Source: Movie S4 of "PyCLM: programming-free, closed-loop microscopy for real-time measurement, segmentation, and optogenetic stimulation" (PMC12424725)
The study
The authors build software that images cells, segments them in real time and uses the result to update patterned light stimuli, and apply it to cultured human epithelial cells carrying light-sensitive tools.

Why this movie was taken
It is the example of stimulating every cell in a field separately. A monolayer of MCF10A cells expressing OptoEGFR (an EGF receptor activated by 450 nm blue light through clustering) is stained with an infrared-fluorescent Hoechst dye marking nuclei (grey). Nuclei are segmented with Cellpose, the field is divided into one region per cell (Voronoi), and each region receives a light gradient oriented counterclockwise relative to the image centre. Left: nuclear dye. Right: same image with the illumination pattern overlaid in teal; teal is the delivered light, not a cell marker. Light pulses every 1 min; images every 5 min, 20X air objective. Printed clock is hh:mm after stimulation, 00:00 to 12:00. Scale bar 100 µm.

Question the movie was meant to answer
How, if at all, do the cells and the tissue respond over time to light gradients applied to each cell individually?

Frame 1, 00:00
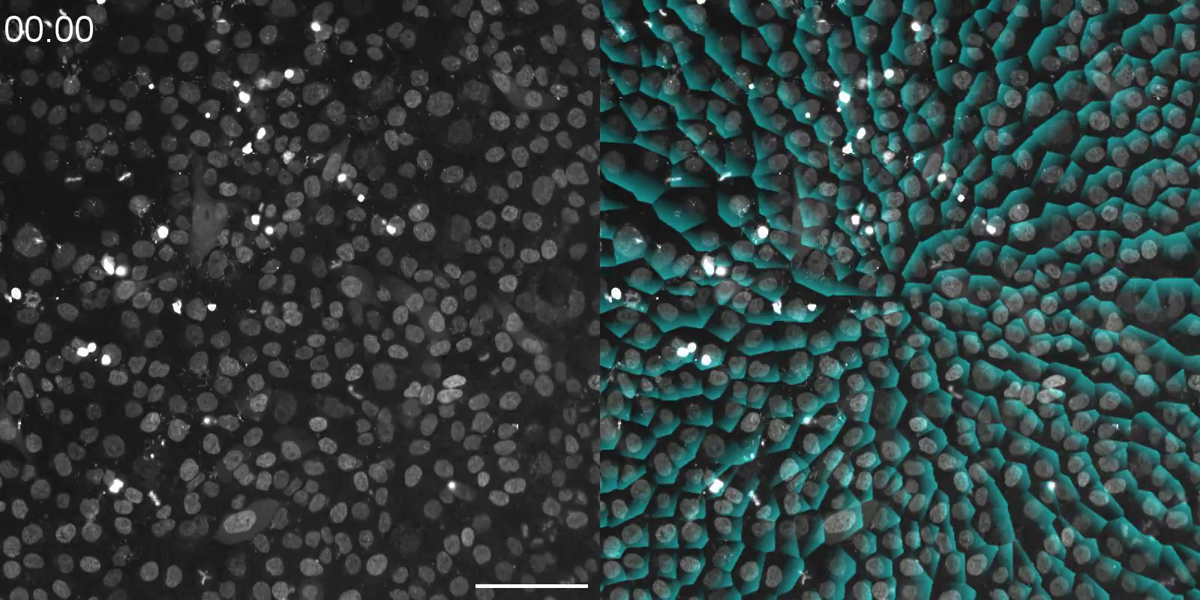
MCF10A cells, a non-transformed human mammary epithelial line, form a sheet here in which each cell crawls on its substrate while tied to its neighbours by junctions. EGF receptor signalling normally drives their proliferation and motility: ligand-bound receptors cross-activate and signal through Ras-ERK and PI3K, which promote Rac-driven protrusion and actomyosin remodelling. OptoEGFR replaces ligand with blue light, which clusters the receptors. A gradient across one cell could therefore make one side signal more strongly and perhaps become its front, provided the activated receptors and downstream signals do not spread and even out within the cell. The experiment asks whether many such private cues, all pointing counterclockwise, add up to collective rotation, or whether neighbour coupling and crowding override them.

At 00:00 the sheet shows no obvious prior order. Most nuclei are smooth, oval interphase nuclei without a shared orientation, spread at much the same density across the field and slightly tighter near its centre. Bright bars and a ragged ring in the left half are the chromosomes of cells already in mitosis; rounder, very bright bodies are probably condensed nuclei of dead cells or debris, and a few oversized nuclei may be polyploid. Each region is lit most strongly on its counterclockwise side, but its borders are computed from nuclei; true cell edges and receptor activity are not visible. Motion cannot be judged from one frame.

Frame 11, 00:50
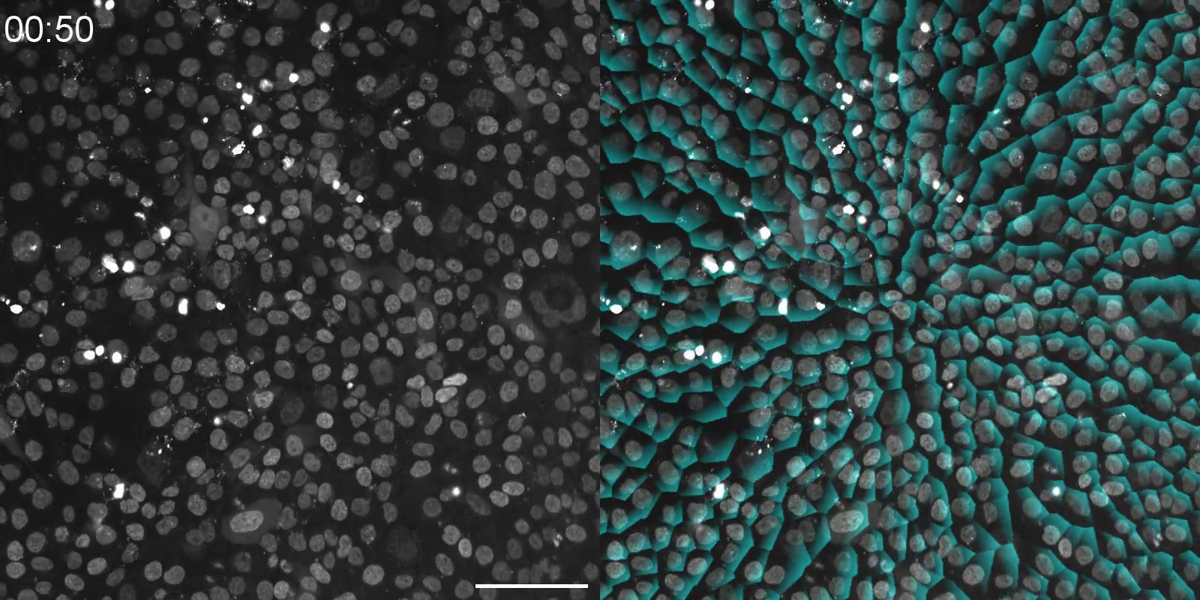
Within these first 50 minutes the sheet already begins to turn with its light cues. Averaged over living nuclei away from the centre, counterclockwise drift climbs from about 2 µm per hour in the first quarter-hour to about 5 by 00:50. Nuclei left of the centre descend about 3 µm, those below shift right about 3 µm and those at right rise about 3 µm, while those above barely take part. Individual cells jostle at 7-8 µm per hour, so the bias hardly shows in any one of them. Receptor signalling can begin within minutes, but building protrusions and pulling on neighbours in a jointed sheet takes longer, which suits this gradual start. Opposite motion on opposite sides rules out stage drift, though chance flow remains possible.

Cells also divide, mostly in the left half. One chromosome plate is aligned at 00:35, has split into two parallel bars by 00:40, and its daughter chromatin masses have moved farther apart by 00:50. Sister chromatids therefore parted within about 5 minutes, the fast step once the spindle checkpoint is satisfied. These cells were probably committed to division before the light began, so the mitoses say little about OptoEGFR.

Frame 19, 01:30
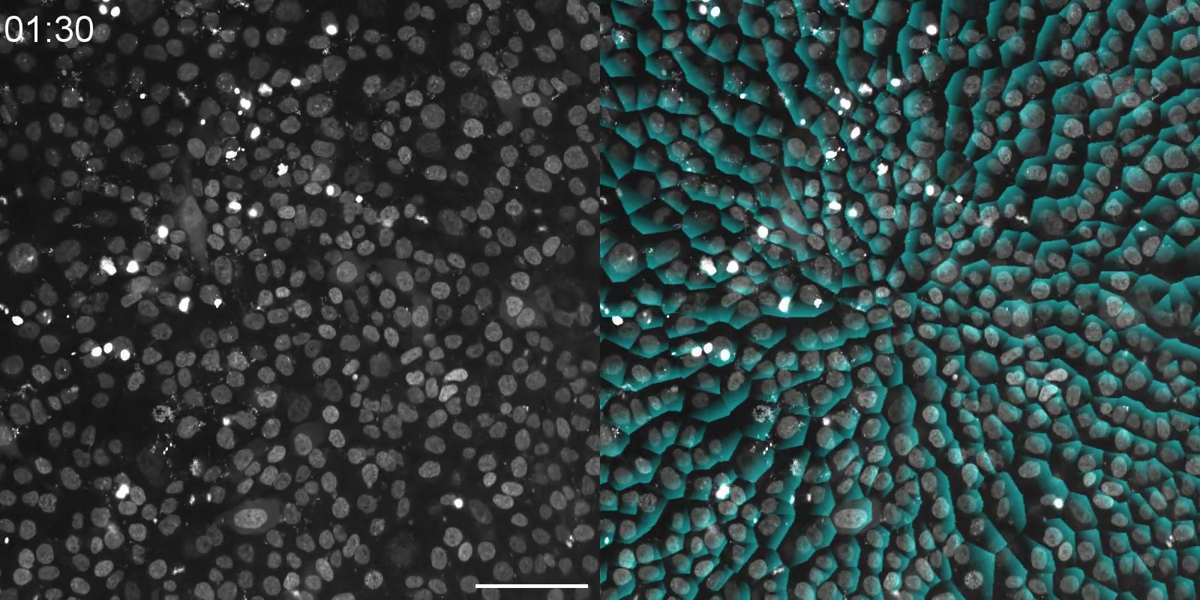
The sheet now turns counterclockwise as a whole, though less firmly above its centre. About four in five living nuclei move with their cue, at a mean of roughly 6 µm per hour. In these 40 minutes nuclei left of the centre descend about 4-5 µm, those below go right about 4 µm and those at right rise about 3 µm; those above go left only about 2 µm and drift downward as well. Random jostling would not align four sides this way, so OptoEGFR is probably biasing protrusion toward each cell's lit side, with junctions sharing the pull. As nuclei move, each cell's gradient is redrawn, keeping the cue directed. A diffusely stained cell above and left of the centre narrows toward a spindle meanwhile.

Division continues. In the left half, one nucleus has condensed by 01:05 and forms a compact bar by 01:15, as expected when the nuclear envelope has broken down and the spindle gathers chromosomes at its equator. Another forms a ring of chromosomes by 01:15. In a third cell, a still rounded nucleus at 01:25 becomes a ragged chromosome cluster by 01:30. These entries are staggered, so they look like ordinary cycling rather than a light-triggered wave.

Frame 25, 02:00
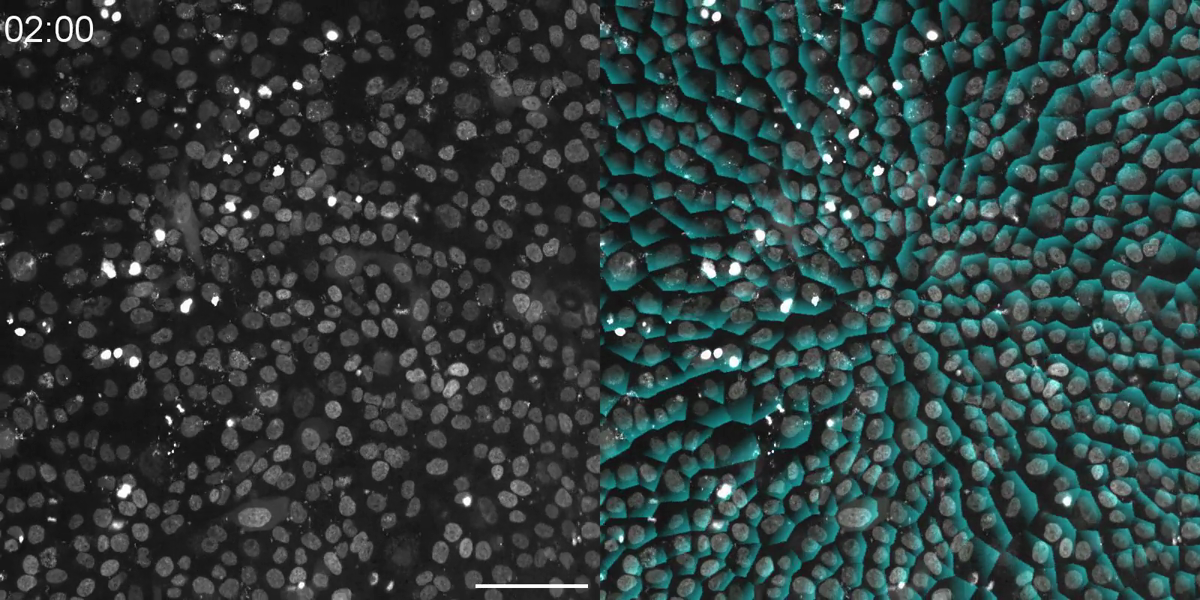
Counterclockwise turning reaches about 7 µm per hour, and nearly nine in ten living nuclei to the left, below and right of the centre now follow their cue. In half an hour those at left descend about 4 µm, those below move right about 4 µm, including the one with the very large nucleus, and those at right rise about 3 µm. Cells above the centre lag, going left by under 1 µm on average and downward by about 2 µm, so coupling or a local flow still competes with the cue there. Light-guided crawling fits the rest, although it has no unlit control here.

Dividing cells complete chromosome segregation. In the lower left, the cell with a ragged chromosome cluster at 01:30 gathers its chromosomes across its equator by 01:35 and into a tight plate by 01:50. They part by 01:55 and lie farther apart at 02:00. Spindle attachment and alignment thus take about 20 minutes, and separation starts within 5. A cell just below is ahead, with two sets by 01:40 that loosen into small daughter nuclei by 02:00.

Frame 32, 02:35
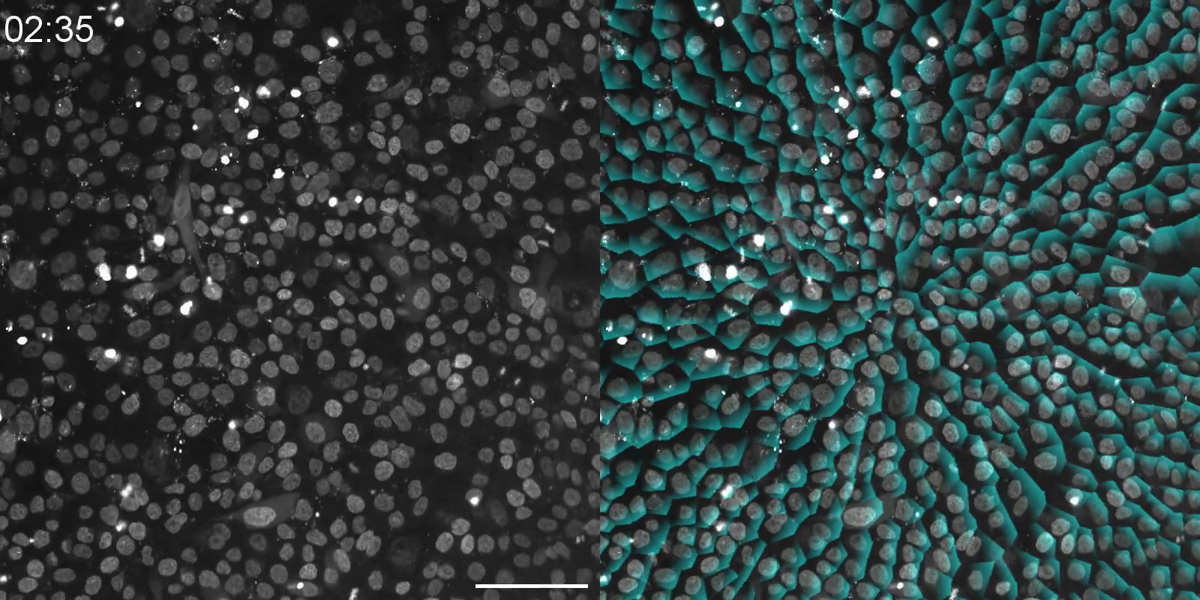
The sheet holds a steady counterclockwise turn of about 7 µm per hour, so the response built up over the first two hours and is now sustained rather than growing. In 35 minutes nuclei right of the centre rise about 4 µm, those below go right about 4 µm and up about 2 µm, and those at left descend about 3-4 µm. Nuclei above go left by only about 1 µm and still partly downward. Bright bodies stuck near the upper-left corner stay fixed while living nuclei stream past them, which excludes stage drift. Probably OptoEGFR signals more strongly on each cell's lit side, biasing Rac-driven protrusion there, and junctions pass on the pull.

Divisions continue out of step. In the right half, one nucleus looks coarsely condensed at 02:10, forms a plate by 02:20-02:25 and parts its chromosomes by 02:30. Another cell nearer the right edge becomes granular by 02:05, gathers its chromosomes by 02:10-02:20 and has two separate sets by 02:25.

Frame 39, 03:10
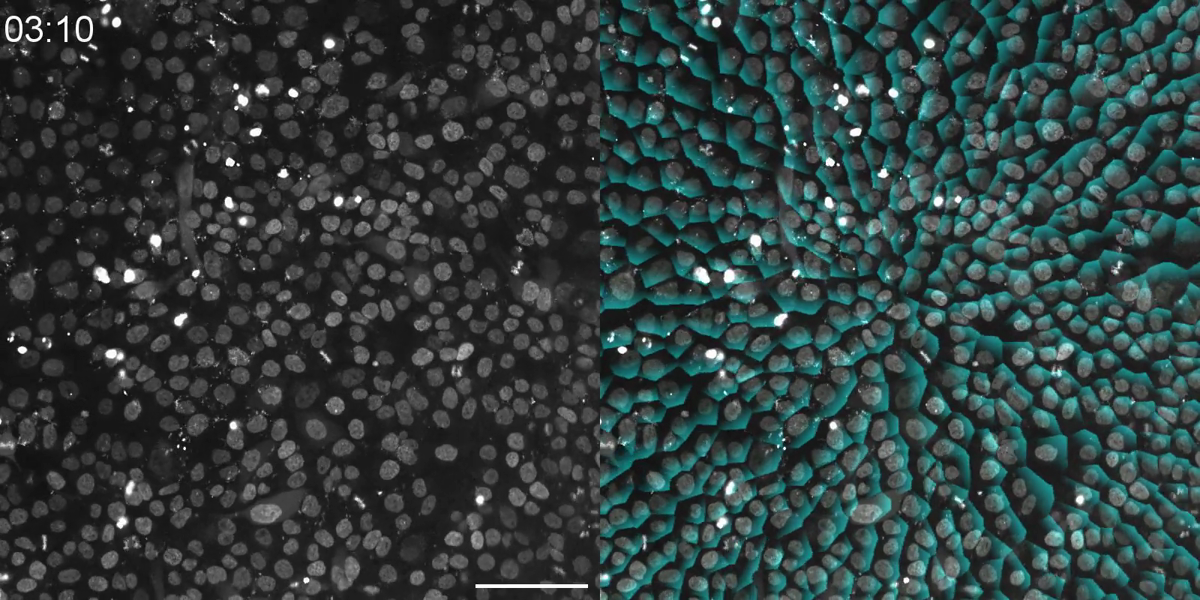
The sheet keeps turning counterclockwise at about 7 µm per hour, fastest on its right side. In 35 minutes nuclei right of the centre rise about 5-6 µm, those below move right about 4 µm, including the one with the very large nucleus, and those at left descend about 3 µm. Above the centre about seven in ten living nuclei go left, by nearly 2 µm on average, although several bright bodies there drift right against the cue. Those bodies are probably dead and only loosely carried, so they under-report the crawling of the cells beneath. The turning centre lies some 70 µm left of the middle of the field, consistent with the right side pulling hardest.

Right of centre, a member of the bright interphase pair condenses at 02:45, has ragged chromosomes by 02:50 and forms a plate by 03:00. Just below centre, another cell goes from a chromosome cluster at 03:00 to a plate at 03:05. A third, near the right edge, enters prometaphase by 03:05. At 03:10, different stages coexist across the field, so division is still not synchronous and ordinary cycling explains it.

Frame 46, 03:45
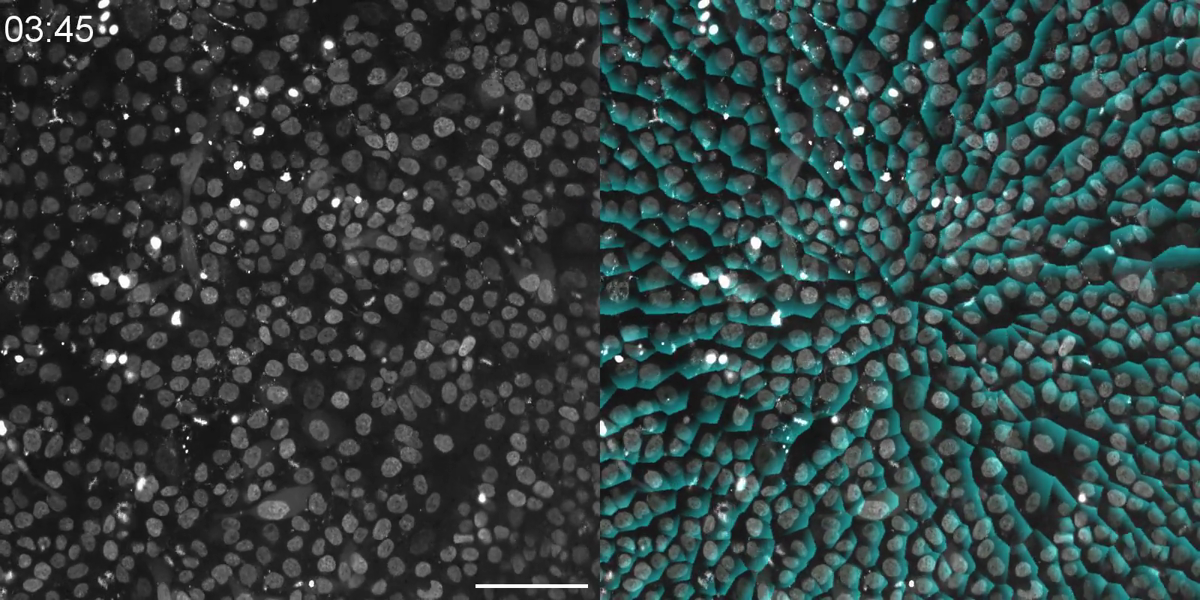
Two cells now attempt to divide three ways while the sheet keeps turning. In the upper left, one cell's chromosomes form a three-armed plate by 03:20-03:30 and part into three clusters by 03:40, so its spindle had three poles. A second, nearer the left edge, holds a similar three-armed figure from 03:30 to 03:45. Extra centrosomes do this, often in cells that have failed an earlier division; in other work tetraploid cells with impaired p53 divide this way more often (PMC3208627). The daughters probably inherit uneven chromosome sets.

Most mitoses stay bipolar and out of step. The plate just below centre splits by 03:20, as does a chromosome set beside the bright interphase nucleus by 03:15. In the lower left, one nucleus condenses at 03:20, forms a chromosome ring by 03:30 and a plate by 03:40-03:45.

The turn continues at about 6-7 µm per hour. In 35 minutes nuclei at right rise about 5 µm, those below move right about 4-5 µm and those at left descend about 3 µm. Living nuclei above the centre also go left, by about 2 µm, whereas bright bodies there barely move; those may be dead cells resting on the sheet.

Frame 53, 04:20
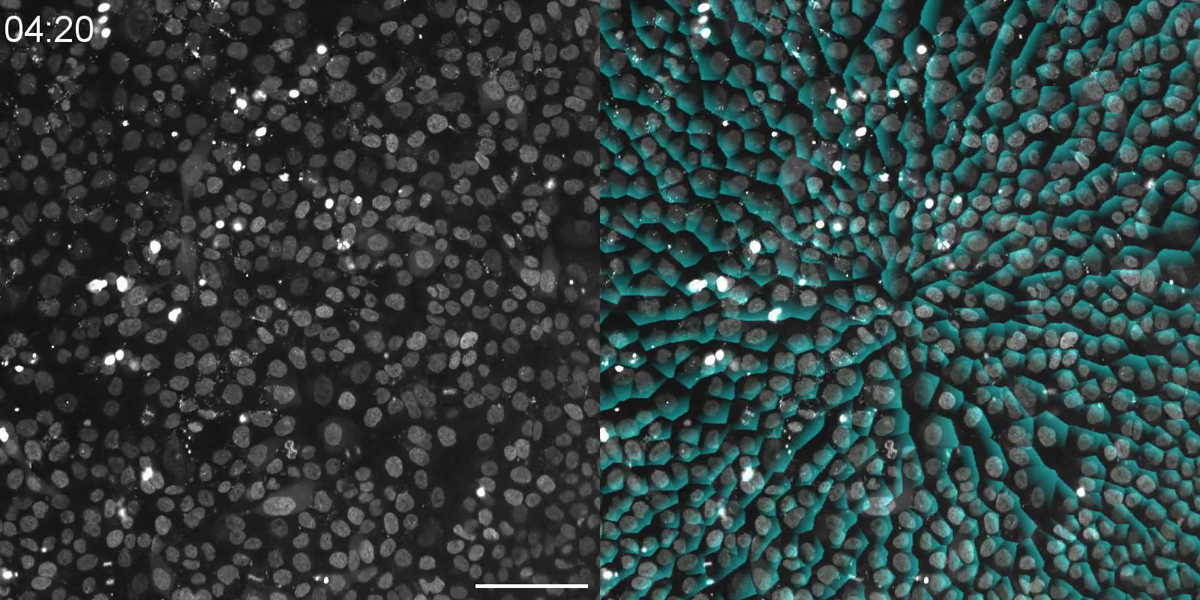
Cells above the centre now join the counterclockwise turn fully, so light-biased crawling looks more likely. Nuclei there move left about 4 µm in 35 minutes, twice as far as before, and almost nine in ten follow their cue, matching the other sides: about 5 µm rightward below, 4 µm upward at right and 3 µm downward at left. Several bright bodies above the centre now shift left too, probably carried along by living cells; others hardly move.

Just up-right of the centre, a nucleus turns speckled at 03:55, becomes a cluster of bright rounded clumps by 04:00-04:10, and the clumps draw together by 04:20 without forming a plate, consistent with apoptotic fragmentation. In the upper left the three-way division has left three small daughter nuclei by 03:50. The second three-armed figure opens by 03:50 and breaks into several masses by 04:00, so it too segregates abnormally. Elsewhere division is ordinary: the lower-left plate splits by 03:50, and below the centre a textured nucleus becomes looped chromosomes between 04:15 and 04:20, consistent with prometaphase.

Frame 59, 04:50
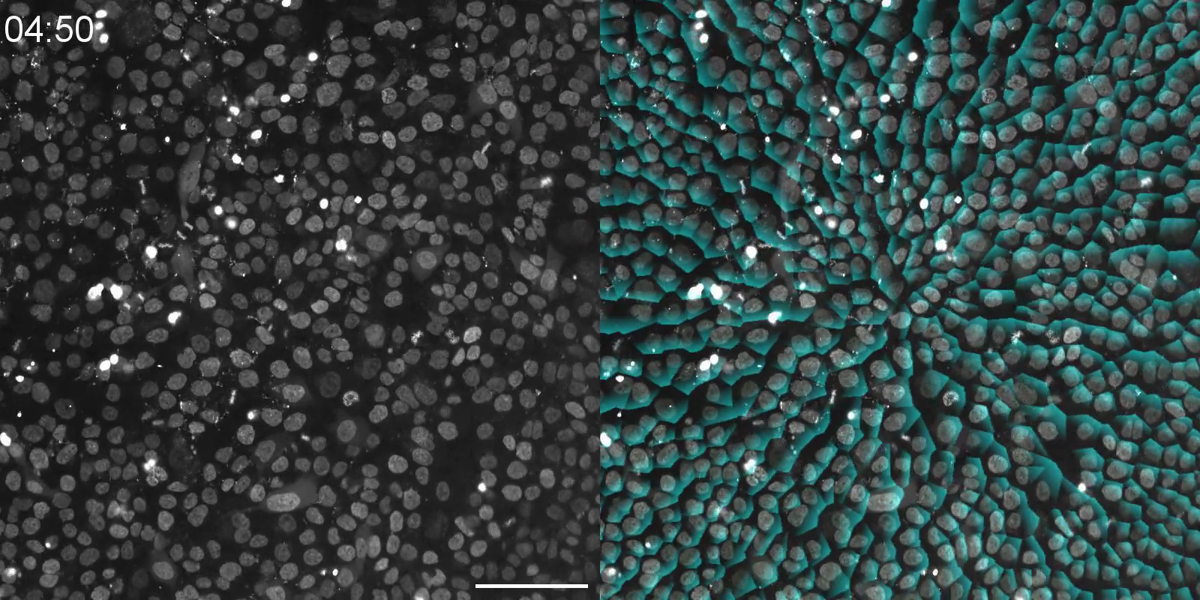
The sheet turns at its fastest so far, close to 8 µm per hour, while several mitoses cluster. In half an hour nuclei above the centre move left about 5 µm and slightly down, those below go right about 4 µm, and those at left descend and at right rise by about 3 µm each. Bright bodies above the centre now mostly move left by about 4-9 µm. All four sides agree, which strengthens light-biased crawling. Nuclei also drift inward by roughly 3 µm per hour, so the sheet is gathering toward the centre as well as turning.

Left of and above the centre, one nucleus with ragged chromosomes by 04:30 has a plate by 04:40 and has just parted it at 04:50. Two others, ragged by 04:35, form narrow plates by 04:45-04:50 and still hold them. A third, below and left of the centre, goes from a ragged cluster at 04:35 to a plate by 04:45. The looped chromosomes below the centre align by 04:30. No wave of division crosses the sheet. OptoEGFR might hasten exit from G2; chance clustering of cycling cells is equally possible, and driving G1 cells to mitosis normally takes longer than five hours.

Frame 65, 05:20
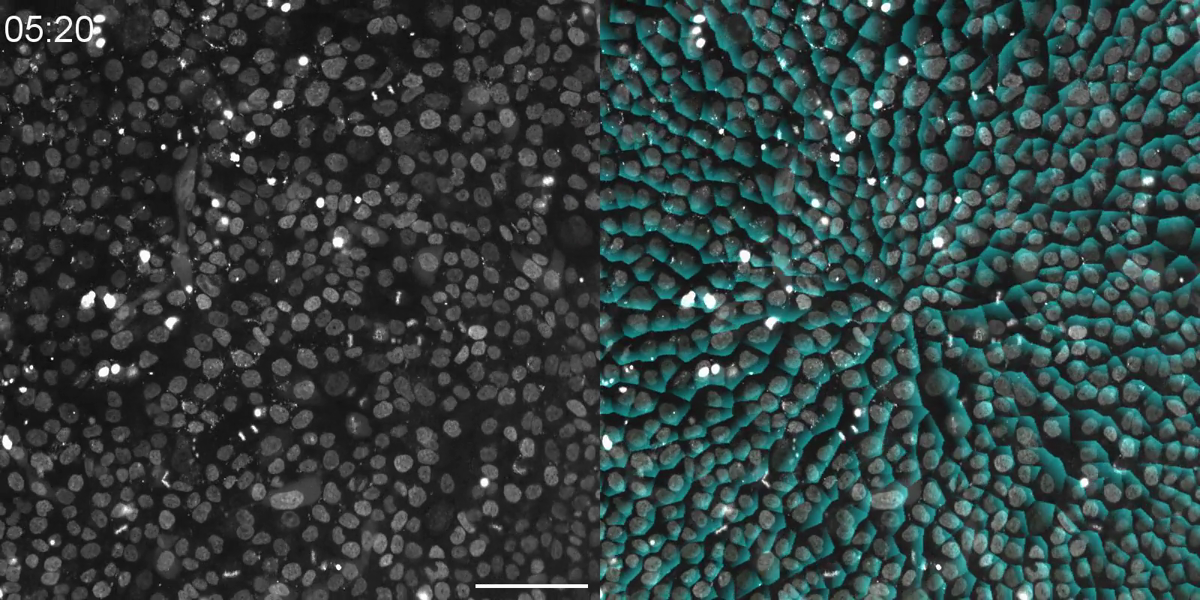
Cells keep entering and completing mitosis while the sheet keeps turning counterclockwise, faster above the centre than elsewhere. In half an hour nuclei above move left about 5 µm, those at left descend about 3 µm, and those below and at right follow by 2.5-3 µm; the very large nucleus moves about 3 µm. Light-biased crawling still fits, with local crowding or mitotic rounding probably making the pull uneven.

In the lower left, one nucleus granular at 04:55 becomes a chromosome ring by 05:00, a plate by 05:10-05:15 and two parting sets by 05:20, roughly 25 minutes from visible condensation to anaphase. The earlier plates in the upper left and below-left of centre separate by 04:55, so that cluster of cells exits nearly together. Two cells right of centre condense around 05:05 and hold plates by 05:15-05:20.

Also in the lower left, a nucleus that was condensing in several lobes at 04:50 forms a sharply bent, V-shaped plate from 05:10 and still holds it at 05:20. A lobed, probably polyploid nucleus entering mitosis could build a spindle with extra poles, which would delay anaphase. Fast alignment elsewhere suggests the light does not generally disrupt spindles.

